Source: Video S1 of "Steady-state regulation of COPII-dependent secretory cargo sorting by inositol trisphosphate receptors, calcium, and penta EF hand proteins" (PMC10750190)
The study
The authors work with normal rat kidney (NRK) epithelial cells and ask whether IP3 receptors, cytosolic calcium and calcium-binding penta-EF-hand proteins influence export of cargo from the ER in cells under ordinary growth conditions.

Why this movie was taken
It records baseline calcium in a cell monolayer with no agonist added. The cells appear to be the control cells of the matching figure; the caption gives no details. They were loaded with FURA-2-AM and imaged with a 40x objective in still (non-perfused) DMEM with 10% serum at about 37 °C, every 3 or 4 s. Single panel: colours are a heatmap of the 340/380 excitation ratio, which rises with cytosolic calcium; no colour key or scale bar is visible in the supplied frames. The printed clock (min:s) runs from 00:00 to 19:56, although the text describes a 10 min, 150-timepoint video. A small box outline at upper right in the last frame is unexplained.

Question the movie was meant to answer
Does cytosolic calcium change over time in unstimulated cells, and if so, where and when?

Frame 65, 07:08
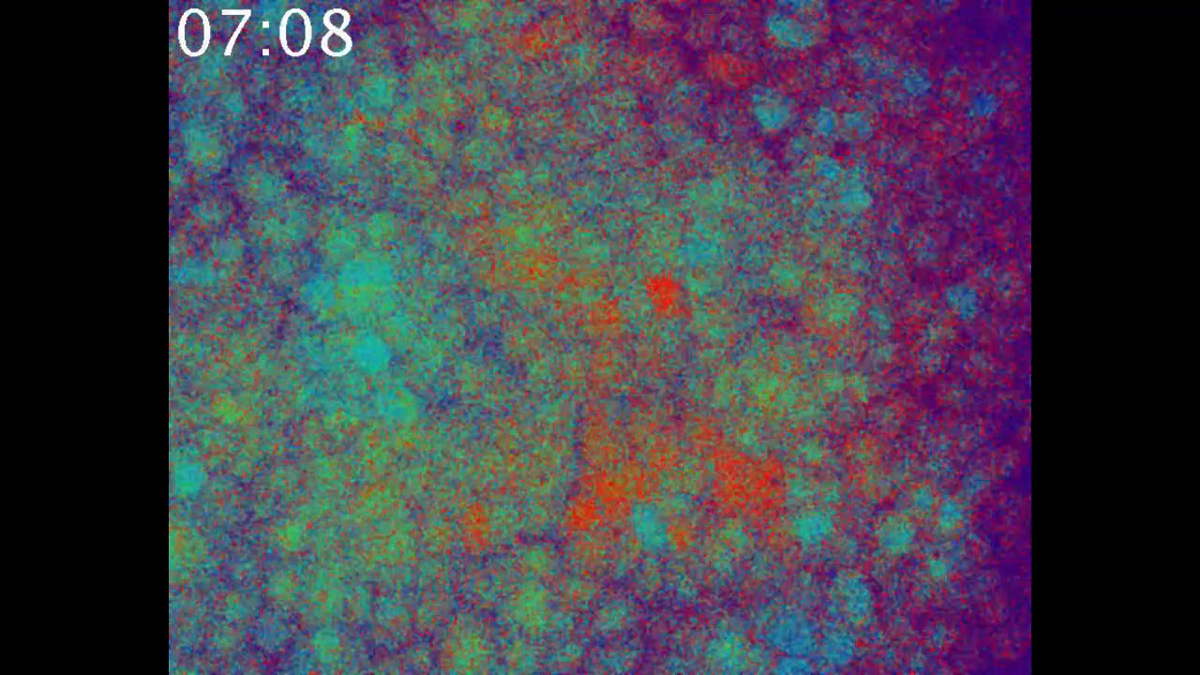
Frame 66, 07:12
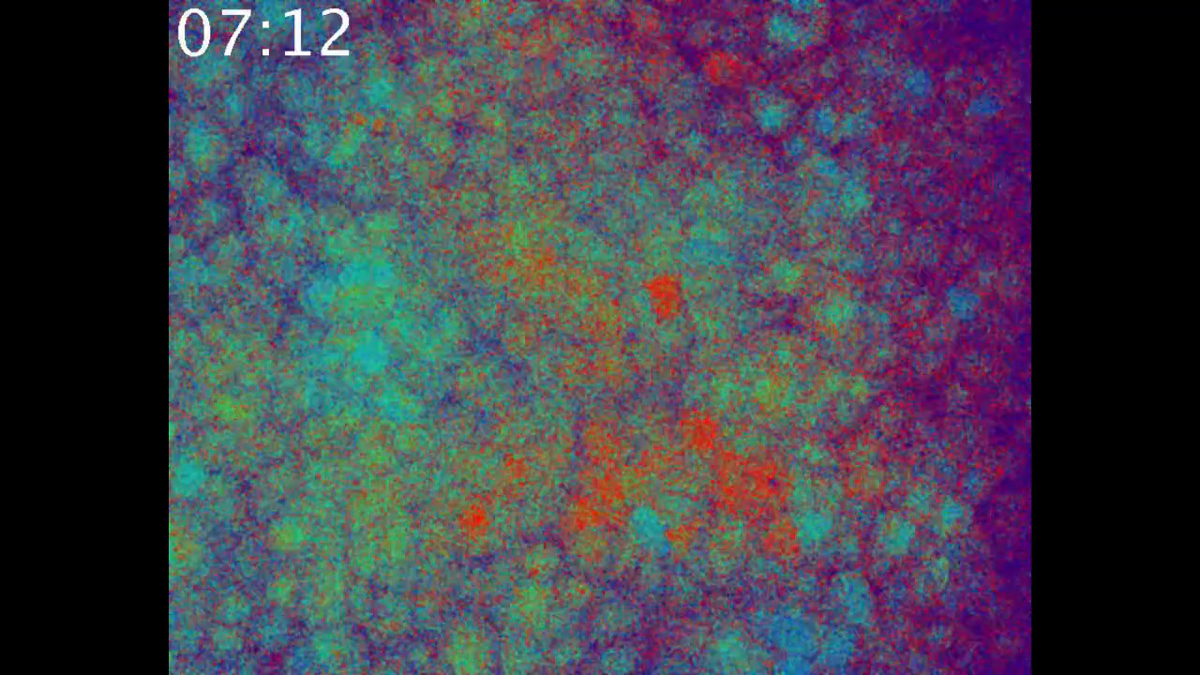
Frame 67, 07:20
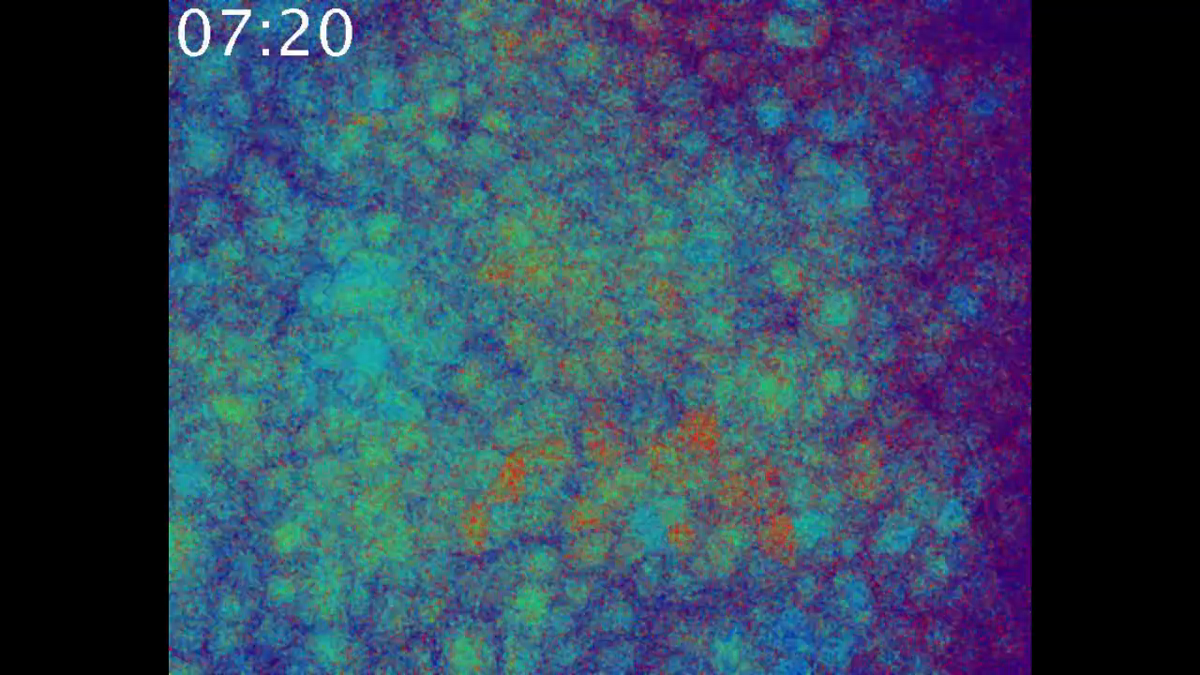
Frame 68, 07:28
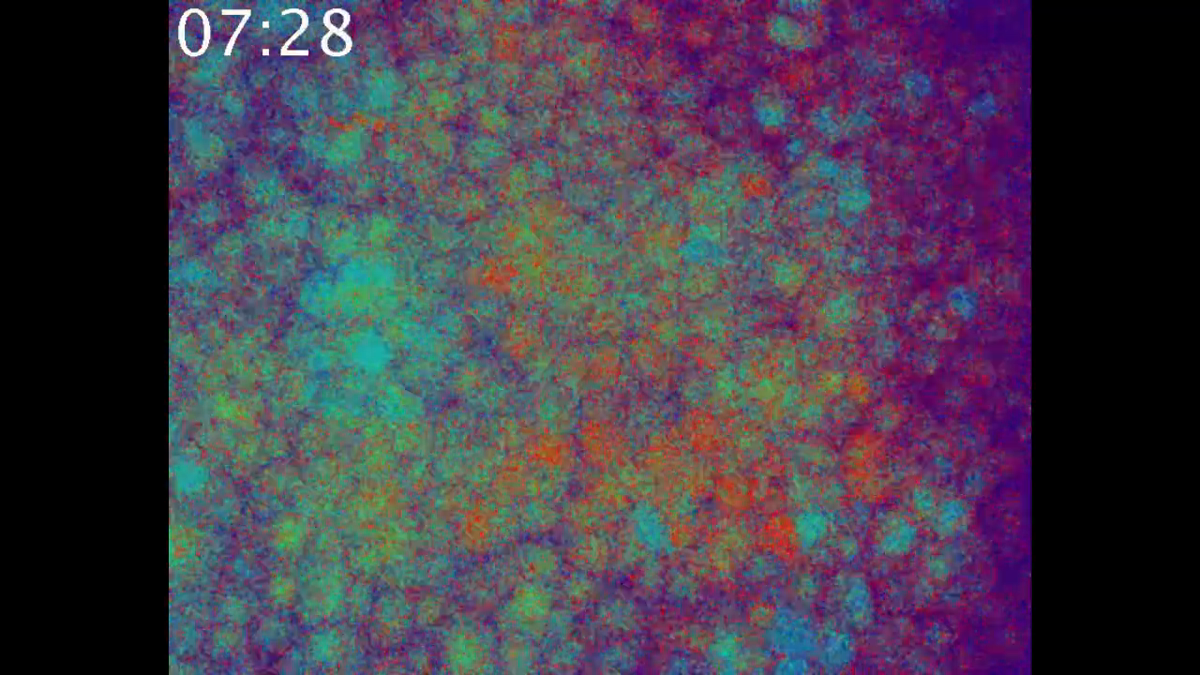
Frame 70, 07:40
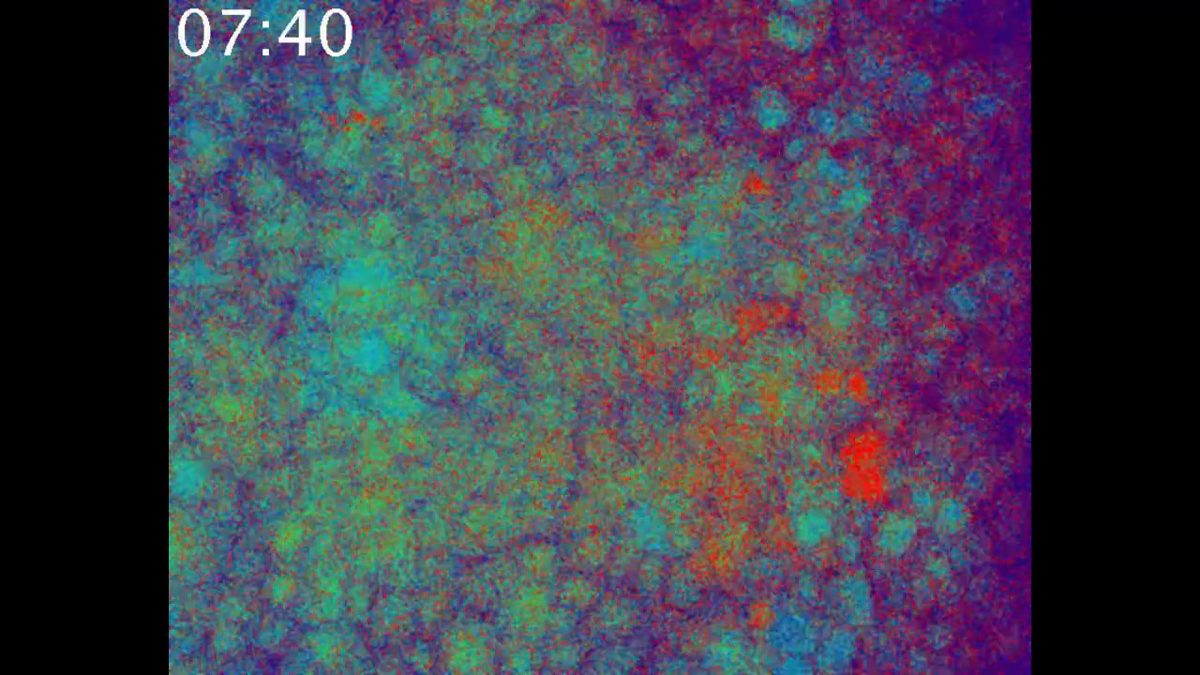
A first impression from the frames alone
A tiny high-ratio focus switches on during the largest episode and never switches off. The notes dismiss this spot as constant, but the contact sheets do not show it at this place up to 06:48. It is faint from about 07:08, clear by 07:28, and still present at 19:56, although smaller in some late frames. It is smaller than a cell and has an irregular, sometimes two- or three-part shape. All other pulses recover, usually within tens of seconds, while this lasts more than 12 min. Possible causes (inference) are a dying, leaking or extruding cell fragment with collapsed calcium control, a calcium-loaded bleb, or settled autofluorescent debris with a false ratio. It appears beside recently active cells, so local calcium overload is worth considering. It appears after group activity began, so it cannot have started the early bouts.

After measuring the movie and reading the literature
A tiny calcium-like spot switches on and stays
In one movie of an unstimulated sheet of rat kidney cells, a single fixed spot smaller than a cell, with a thin crescent beside it, turned to the high-calcium colour within about a minute and stayed so for over 12 minutes, far longer than the cells' ordinary pulses, but the movie cannot show whether this is calcium or a dye artefact.

The tests that would decide what this is, separate 340 and 380 signals, transmitted light and a death dye, cannot be run: the movie shows only the ratio. The cause is therefore untested.

What is seen: in an unstimulated NRK sheet, where groups of cells pulse and recover, one spot did not recover. A core far smaller than a cell, with a thin crescent along the rim of a bright cell, was absent for seven minutes, rose over 40-70 s around 07:20-07:30, and lasted to 19:56. With slow drift removed it is 1 of 116 connected events to run to the end, 756 s against a median of 27 s; the runner-up lasted 295 s. Without that correction it still leads, 1 of 177, but by less (756 against 534 s). There is one such focus, in one movie.

Several measurements narrow the first account. The right-hand piece of the 'three-part' shape was there from the start. The signal does weaken: the red area shrinks from about 140 to 81 px, the crescent loses half its step, and the core keeps 68% raw or 86% after drift correction. Red is clipped above a ratio of about 2.1, hiding the true course. The spot began after the episode's peak at frame 57, and after the adjacent cells had stopped firing at frame 59.

Image artefacts are unlikely: local shift is 0.4 px or less, the rise began before the blue-shifted frame 67, and the spot is visible in the authors' own panels at 07:44 and 08:04.

My preferred inference, about 45%, is a small squeezed, damaged or extruding cell or fragment that lost calcium control. Against it: no shape change or displaced neighbours can be seen, no neighbour responds within 6-90 px around onset, and the spot is redder than a firing patch (0.90 against 0.28, in a broader box), which a false ratio could also give. The main rival, about 28%, is dye loss leaving autofluorescence. Debris is less likely because nothing drifts in. Calcium overload from nearby firing rests on one coincidence of timing.

The source paper scores oscillations and describes the wave; Fig 2C contains the spot unremarked, and Figs 1, S1 and S2 do not bear on it. The nearest opened paper, PMC7771078, reports some heart cells whose calcium stayed high after laser injury. What remains new is only a spontaneous, sub-cell-sized single case, if it is calcium. Interest is low.

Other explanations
1. Dye loss in a thin cell or process, leaving 340-favouring autofluorescence: about 28%. For: lasting step, no neighbour response, saturated ratio. Against: dim gaps in this display look purple (0.21-0.99 purple/blue), not red. Only separate channels would decide.
2. Settled autofluorescent debris or particle: about 13%. For: small, lasting, strongly red. Against: no approach or translation, crescent follows a cell rim, rise takes 40-70 s.
3. Long physiological plateau in a living cell or process: about 11%. For: a cell at the bottom that fired near 15:00 decayed over minutes (components up to 113 s), and one other patch lasted 295 s, so the durations are not wholly separate. Against: over 12 min, in an area far below one cell.
4. Codec, drift, display or 340/380 registration artefact: about 3%. Against: 0.4 px or less shift, no matching low-ratio rim seen, spot visible in the authors' own panels, onset begins before the frame-67 glitch.

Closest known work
Nearest opened: PMC7771078 (passages). After laser ablation of single heart cells, some cells' calcium 'remained high' with membrane retraction, which its authors suggest may be irreversible damage. Same: persistent high calcium where others recover. Differs: induced injury, Fluo-4, heart cells; no injury here, no wave in neighbours, identity unknown. Left as new: only a spontaneous, sub-cell-sized case in a kidney sheet, n=1, if it is calcium at all.
PMC11232372 (opened, passages): calcium-filled neurons that do not join network activity, rising alongside propidium-positive cells. Differs: brain slice, trauma, whole cells, death dye.
PMC10750190 (source, opened): same movie; waves reported, spot visible but not discussed.
PMC6409003 (abstract only): oscillations after wounding of corneal endothelium.
From memory, not tested: calcium waves around extruding MDCK cells; my searches did not retrieve that paper.

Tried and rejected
Spot constant from the start: rejected for core and crescent, true for the right-hand lobe. Drift: rejected. Frame-67 glitch as cause: rejected, the rise had begun by frames 64-65. Near-zero denominator noise: disfavoured, not excluded. Other lasting foci: none as long, but patches of 295 s and 161 s exist. Neighbour trigger or response: none seen, by a measure that finds 15-21 active blocks when those neighbours do fire (frames 45-48, 55-57); inner ring also flat apart from drift, and shows the frame 45-48 firing. One script ran out of memory and was redone.

